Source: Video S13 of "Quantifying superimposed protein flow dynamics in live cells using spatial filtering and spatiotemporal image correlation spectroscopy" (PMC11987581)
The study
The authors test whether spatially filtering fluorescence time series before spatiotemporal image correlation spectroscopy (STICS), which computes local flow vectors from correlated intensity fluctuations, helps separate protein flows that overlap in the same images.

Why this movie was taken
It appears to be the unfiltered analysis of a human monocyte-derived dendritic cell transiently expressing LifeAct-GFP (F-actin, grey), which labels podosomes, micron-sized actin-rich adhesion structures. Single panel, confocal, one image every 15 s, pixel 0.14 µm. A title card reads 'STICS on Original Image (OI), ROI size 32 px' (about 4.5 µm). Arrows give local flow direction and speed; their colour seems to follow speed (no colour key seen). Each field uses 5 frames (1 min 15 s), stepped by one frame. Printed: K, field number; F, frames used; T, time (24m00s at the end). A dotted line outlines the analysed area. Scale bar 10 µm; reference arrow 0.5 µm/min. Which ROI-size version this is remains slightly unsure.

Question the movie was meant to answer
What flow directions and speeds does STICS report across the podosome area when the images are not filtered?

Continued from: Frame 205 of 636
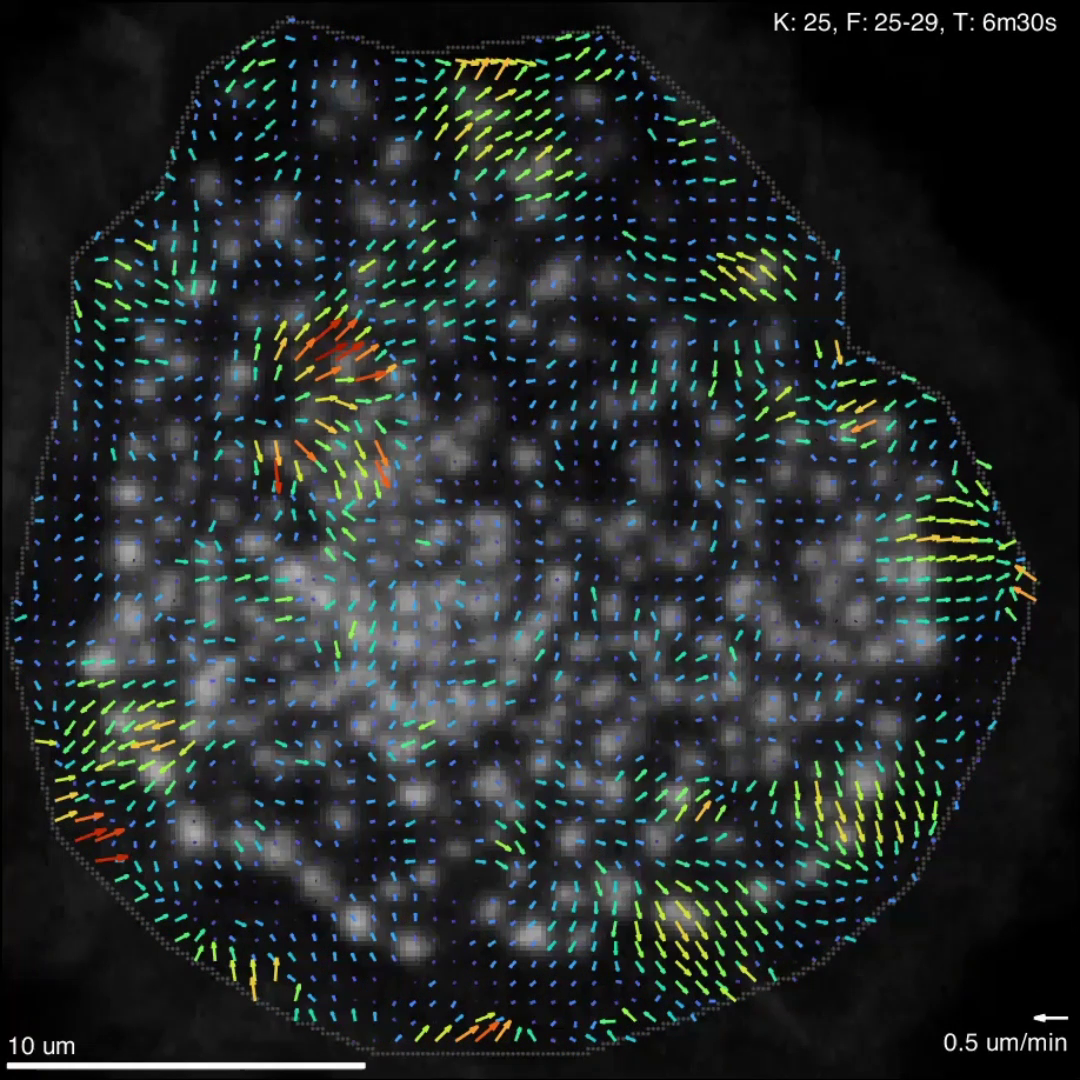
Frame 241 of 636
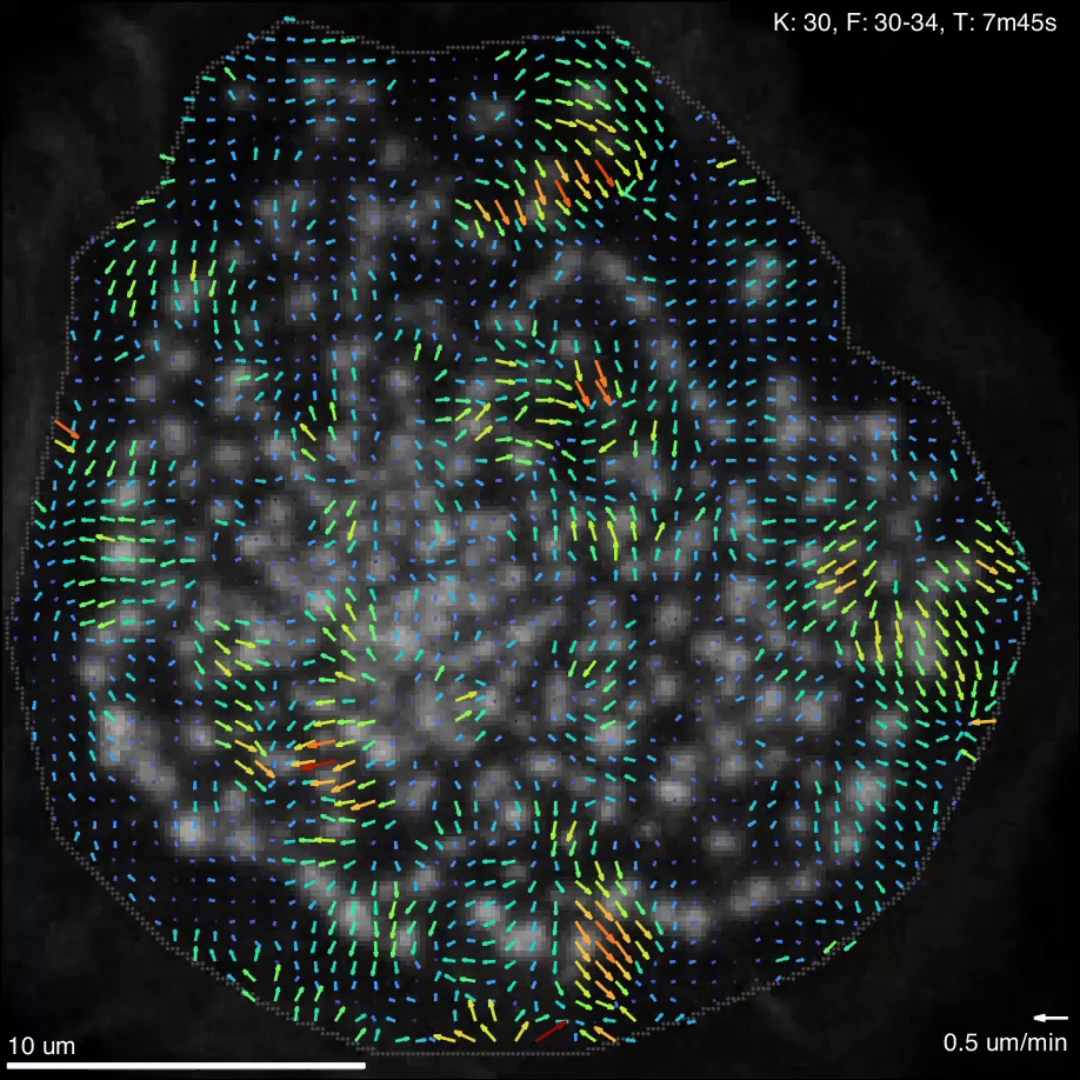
The dendritic cell leaves one gap open and opens another in its podosome field. Above the diffuse zone, the divergence fades within 15–30 s, but the emptied spot stays dim to the end of the interval. The vectors therefore report the moment of core loss, not the lasting gap.

On the right flank, outward vectors build until about 7 min 15 s as actin signal spreads past the old cluster border and brightens there by well over a third. A gap then opens behind it, and vectors point away from the gap. Because the outer side gains actin while the middle empties, outward assembly or a short spread of the cores must accompany any core loss, and the still frames cannot tell these apart.

On the lower left, outward vectors peak around 7 min and then die away, leaving an elongated, nearly still group of cores near the margin, probably through short drift plus assembly. In the upper lobe, a curved line of actin appears, perhaps podosomes linked in a row.

The diffuse zone's lower border shows a brief outward surge that turns sideways. Its interior looks streakier, possibly because connecting filaments are bundling, but closely packed cores could look alike.

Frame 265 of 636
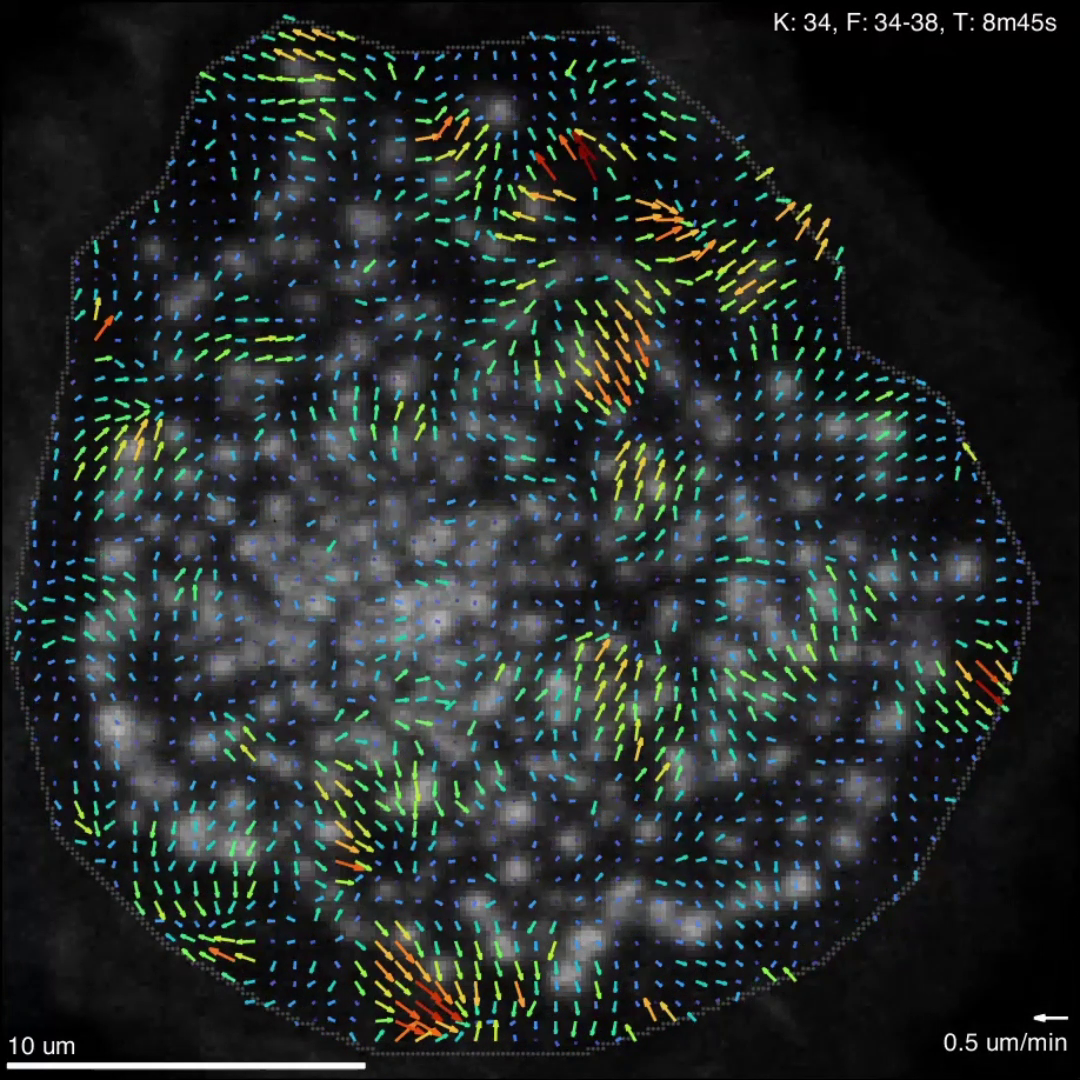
The dendritic cell sustains one directed actin movement while it keeps turning cores over elsewhere. Beneath the curved line in the upper lobe, actin signal appears inside the arch, and vectors toward the lower right strengthen until about 8 min 30 s, then tilt downward. The end windows share only one image, so this flow lasts longer than the one-minute life I gave the patches. Filaments pulling linked cores inward would fit, but so would assembly advancing along one side. The arch itself dims, perhaps as its cores or links disassemble.

Above the arch, a bright actin patch near the upper-right margin disappears, and inward vectors give way to fast ones diverging from the emptied area, again favouring core loss as a source of apparent flow. At the bottom, another fast patch appears beside cores that have faded, while neighbouring cores brighten into a chain.

The right flank's outward surge mostly dies away, leaving separate cores. The diffuse zone stays dense and slow, though a core-poor gap now lies along its right side.

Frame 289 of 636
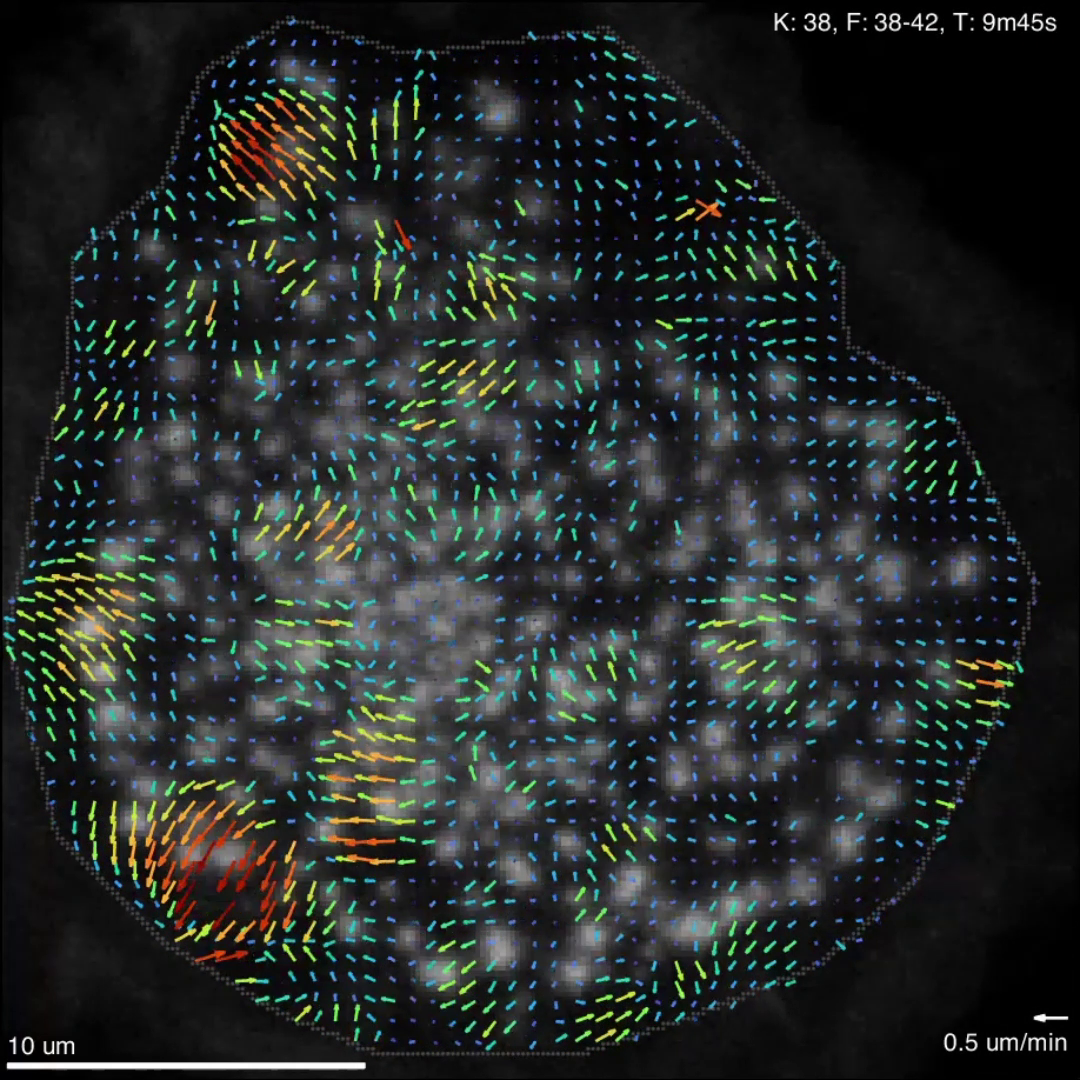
The dendritic cell ends the directed movement beneath the arch and shifts its fastest actin motion to two sites near the cluster margin. The vectors under the arch slow from 9 min, and by 9 min 15 s separate cores occupy the area, so the flow was longer than most patches but still transient. Cores also appear in the gap beside the diffuse zone, another local refilling.

At the lower left, outward vectors build steadily to about 0.5 µm/min over and beside the elongated core group. The group loses its compact outline and dims slightly, by roughly a sixth at most, while the rim outside it stays dark. Core loss alone looks too small to explain so fast a patch, so spreading or outward pulling of linked cores may contribute. In the upper-left lobe, fast outward vectors arise by 9 min 15 s and remain strong; vectors below them point away, so a local divergence fits better than whole-lobe advance.

The diffuse zone shrinks to a smaller bright patch. Its upper border moves outward around 9 min 15–30 s, and parts of its lower edge now move sideways, perhaps because filaments slacken or cores re-form there.

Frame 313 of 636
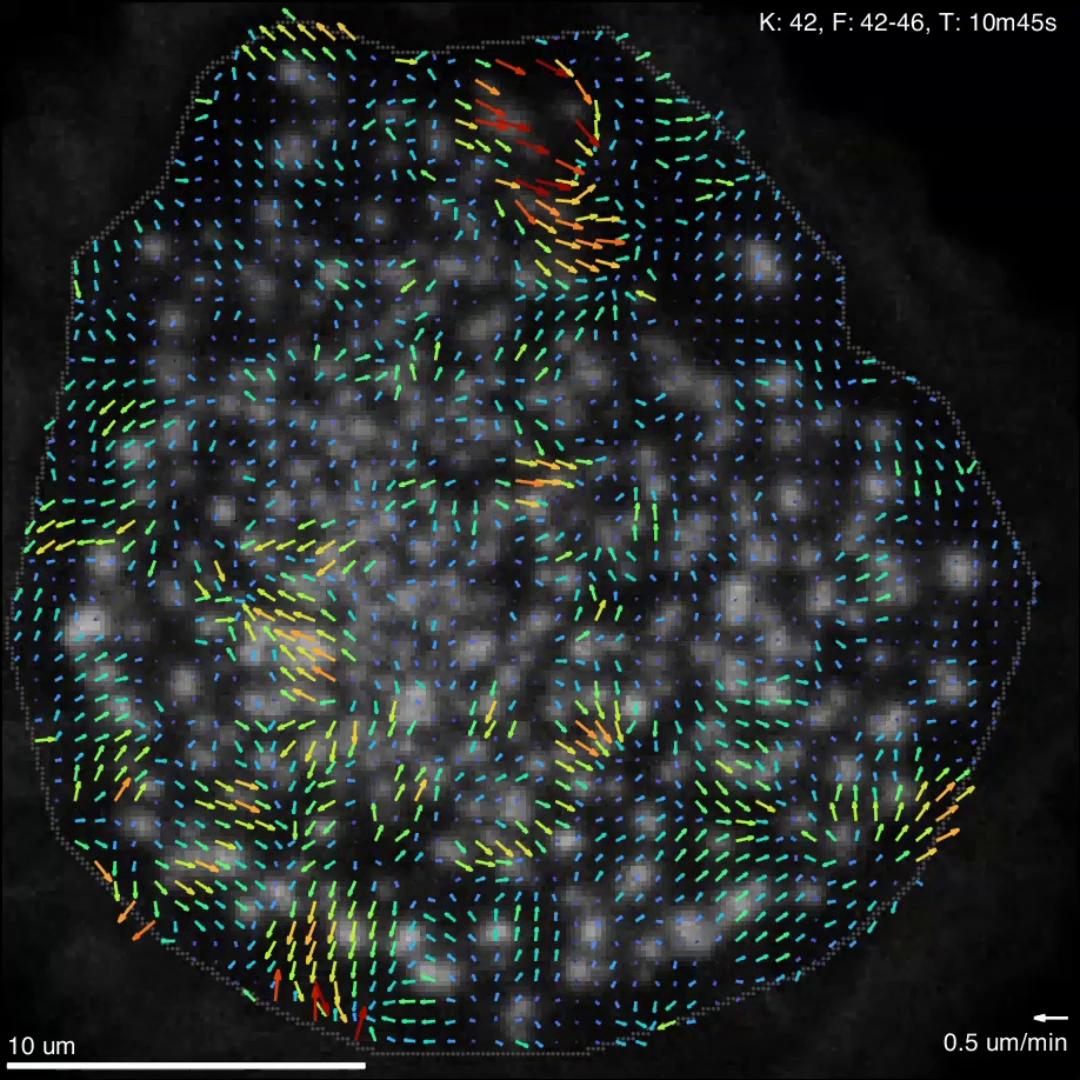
The dendritic cell extends its podosome cluster outward at the lower left while a gap opens between there and the diffuse zone. Outward vectors swing toward the margin by 10 min 15 s, the elongated core group recovers its brightness, and actin outside it roughly triples, filling what had been a dark rim. The outward vectors therefore precede and accompany a real gain of actin on that side. On the gap's inner side, actin shifts toward the diffuse zone. Vectors still fan from the darkened centre at 10 min 30 s, then mostly collapse. Because one flank gains so much actin, core loss alone does not explain this site; disassembly paired with neighbouring assembly, or spreading of linked cores, fits better.

The upper-left outward patch is gone by 10 min. Near the top margin, an isolated core dims and vectors reaching about 0.5 µm/min arise around the dark area beside it, so turnover or a poorly constrained fit is likelier than transport. Conversely, a core triples in brightness on the upper-right flank almost in place and with only slow vectors, as expected for assembly.

The diffuse zone's haze thins slightly, so its cores stand out more clearly, and some drift outward at its left end.

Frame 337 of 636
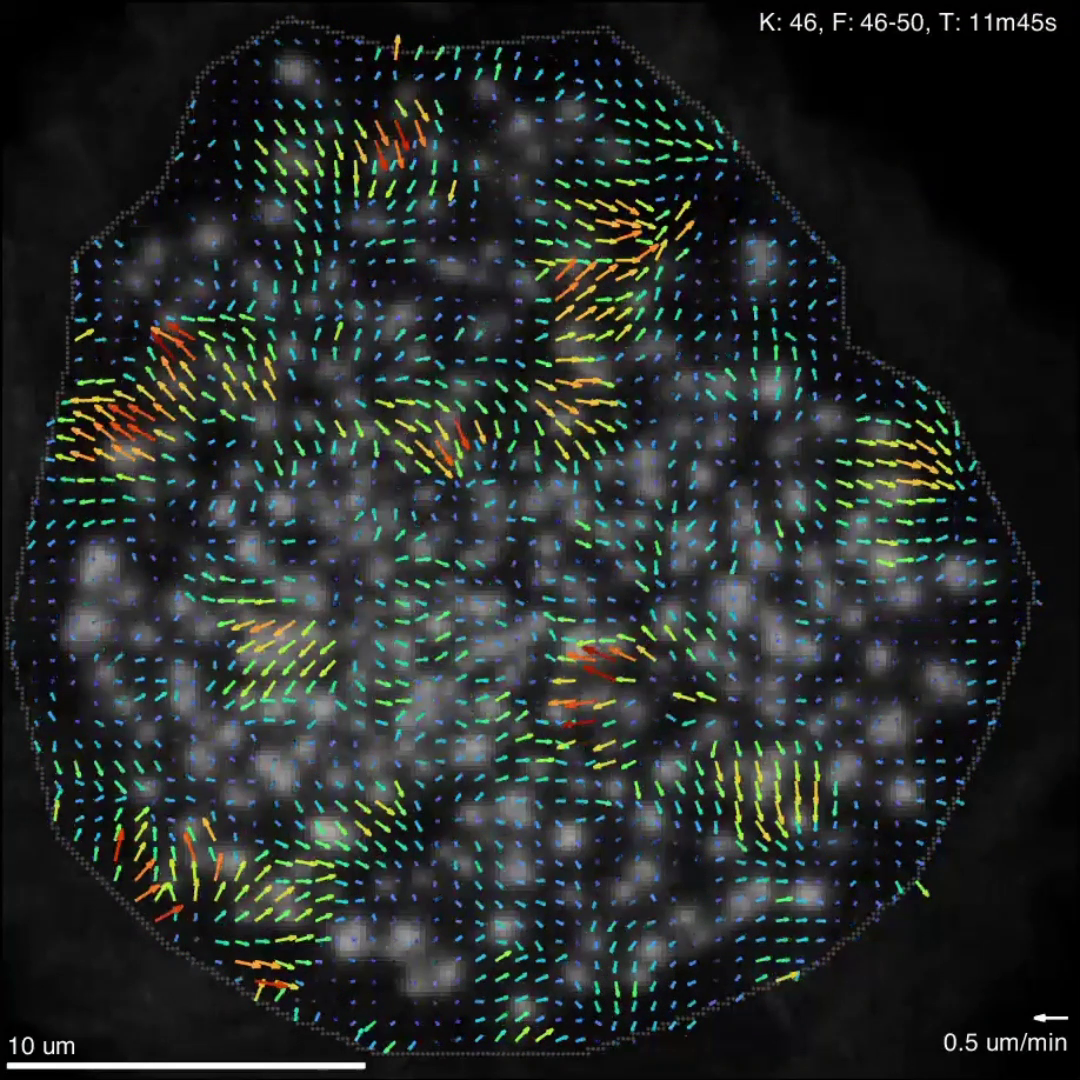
The dendritic cell clears podosome cores between its upper lobe and the diffuse zone while rebuilding them near the top margin. Vectors in the dim top area stay near 0.5 µm/min until about 11 min 30 s, then slow as separate cores appear there, supporting my reading of turnover or a poor fit rather than transport. Below it, the actin-poor band widens and by 11 min 45 s vectors point away on several sides: toward the left flank, the diffuse zone and the right. A second gap opens right of the diffuse zone, with fast vectors along its near edge heading toward that zone. Core loss explains both fans most simply; network recoil may add to them.

The isolated upper-right core loses about a fifth of its actin while drifting only about 0.3 µm, and the vectors around it are slow and match that drift. A left-flank core brightens equally quietly. Turnover of one core therefore need not create fast apparent flow, which probably arises when neighbouring cores change out of step.

At the bottom, the outward patch dies away, leaving bright, slow-moving cores.

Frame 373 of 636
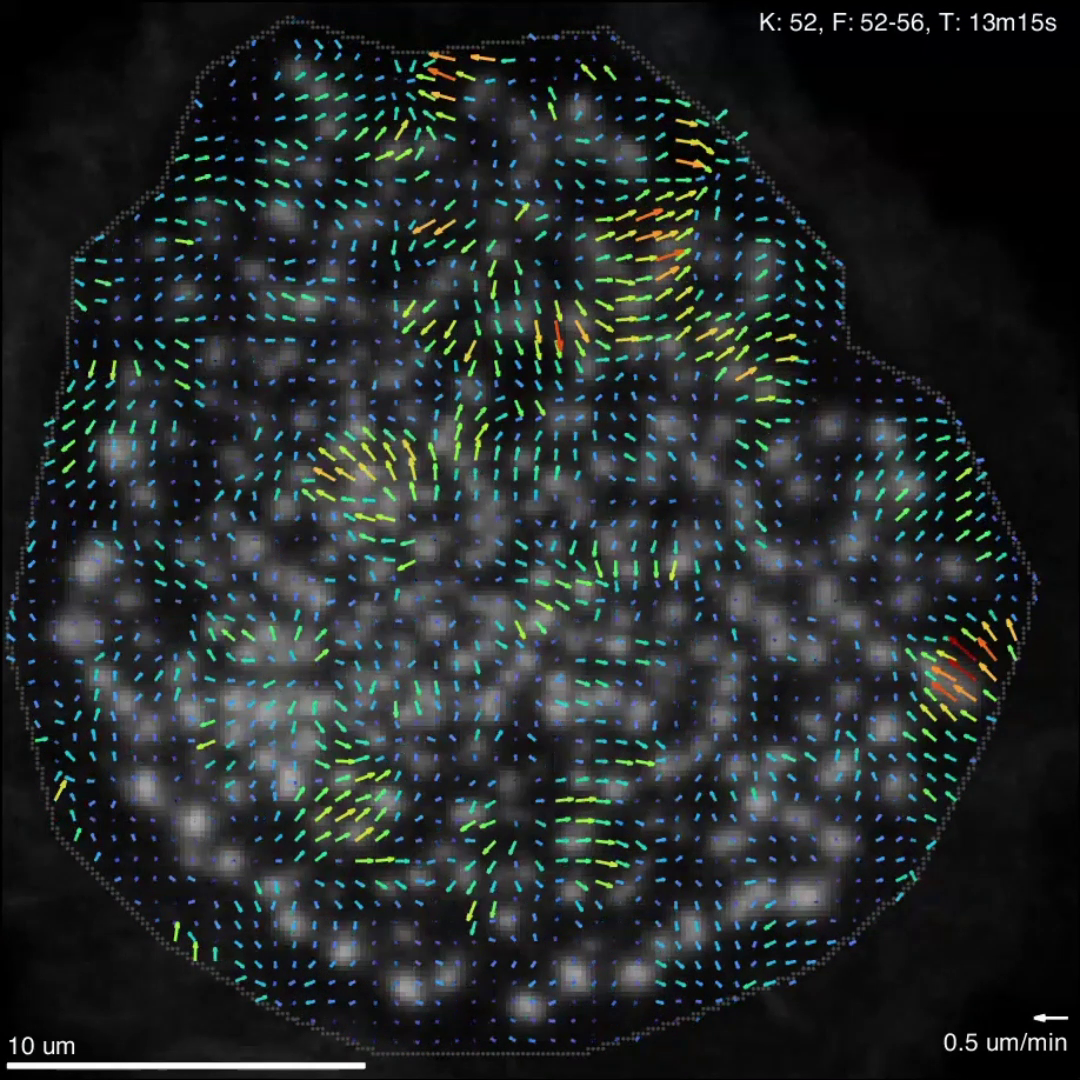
The dendritic cell refills the gap right of the diffuse zone while its lower podosomes become arranged in an arc along the margin. At that gap, vectors pointing toward the diffuse zone give way to ones converging on the gap by 12 min 30–45 s. They then weaken, and separate cores occupy the area. This is the counterpart of the earlier divergences: new actin assembly can draw the correlation inward just as core loss spreads it outward, although contraction of linking filaments could also contribute.

At the bottom, flow switches to outward around 12 min 30 s, then dies away as a nearly still row of bright cores becomes clear at the margin. The number of cores farther inside hardly changes, so short drift and one-for-one replacement of cores could both have sharpened the arc.

In the upper lobe, vectors still point right beside the core-poor area in windows sharing no images. Their pattern is disturbed in between, so recurrent turnover fits at least as well as steady transport.

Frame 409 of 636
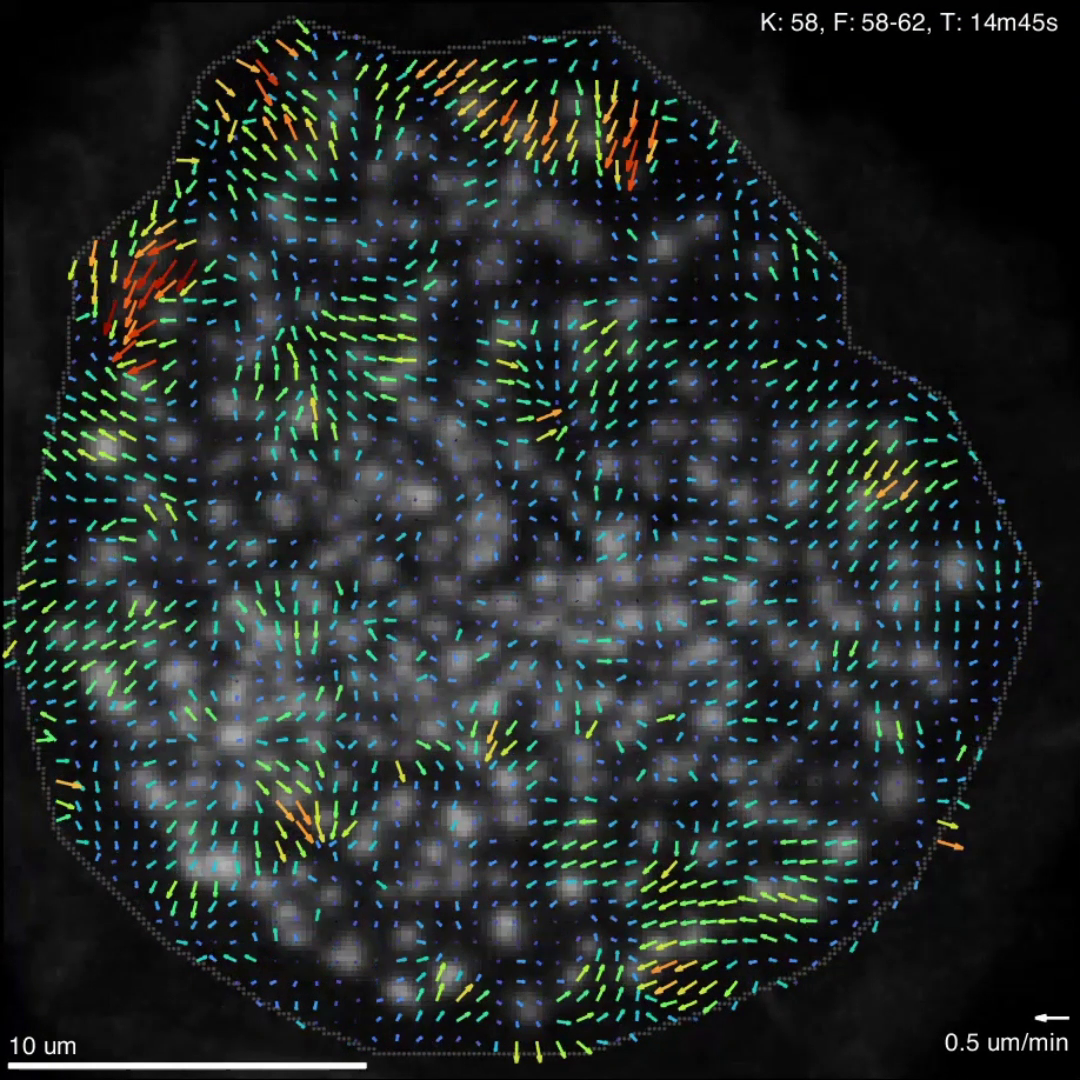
The dendritic cell now reverses the lower rearrangement: podosome cores fade from the marginal arc while cores reappear farther inside. The elongated bright group at the lower right is lost by 14 min 45 s, and vectors run along the margin toward the arc's middle, where several cores have also dimmed. Loss from the arc would shift the correlation this way, though pulling through linking filaments may add to it. The arc therefore looks like a temporary arrangement, not a lasting outward advance.

On the upper-right flank, fast vectors become arranged around a single spot by 14 min 15 s, then mostly subside, leaving few cores there, consistent with local turnover.

At the left shoulder, fast inward vectors turn outward along the margin within about 45 s and keep strengthening. Few cores lie there, so a poorly constrained fit is likelier than a real reversal of transport. Fast inward vectors at the dim top margin carry the same doubt.

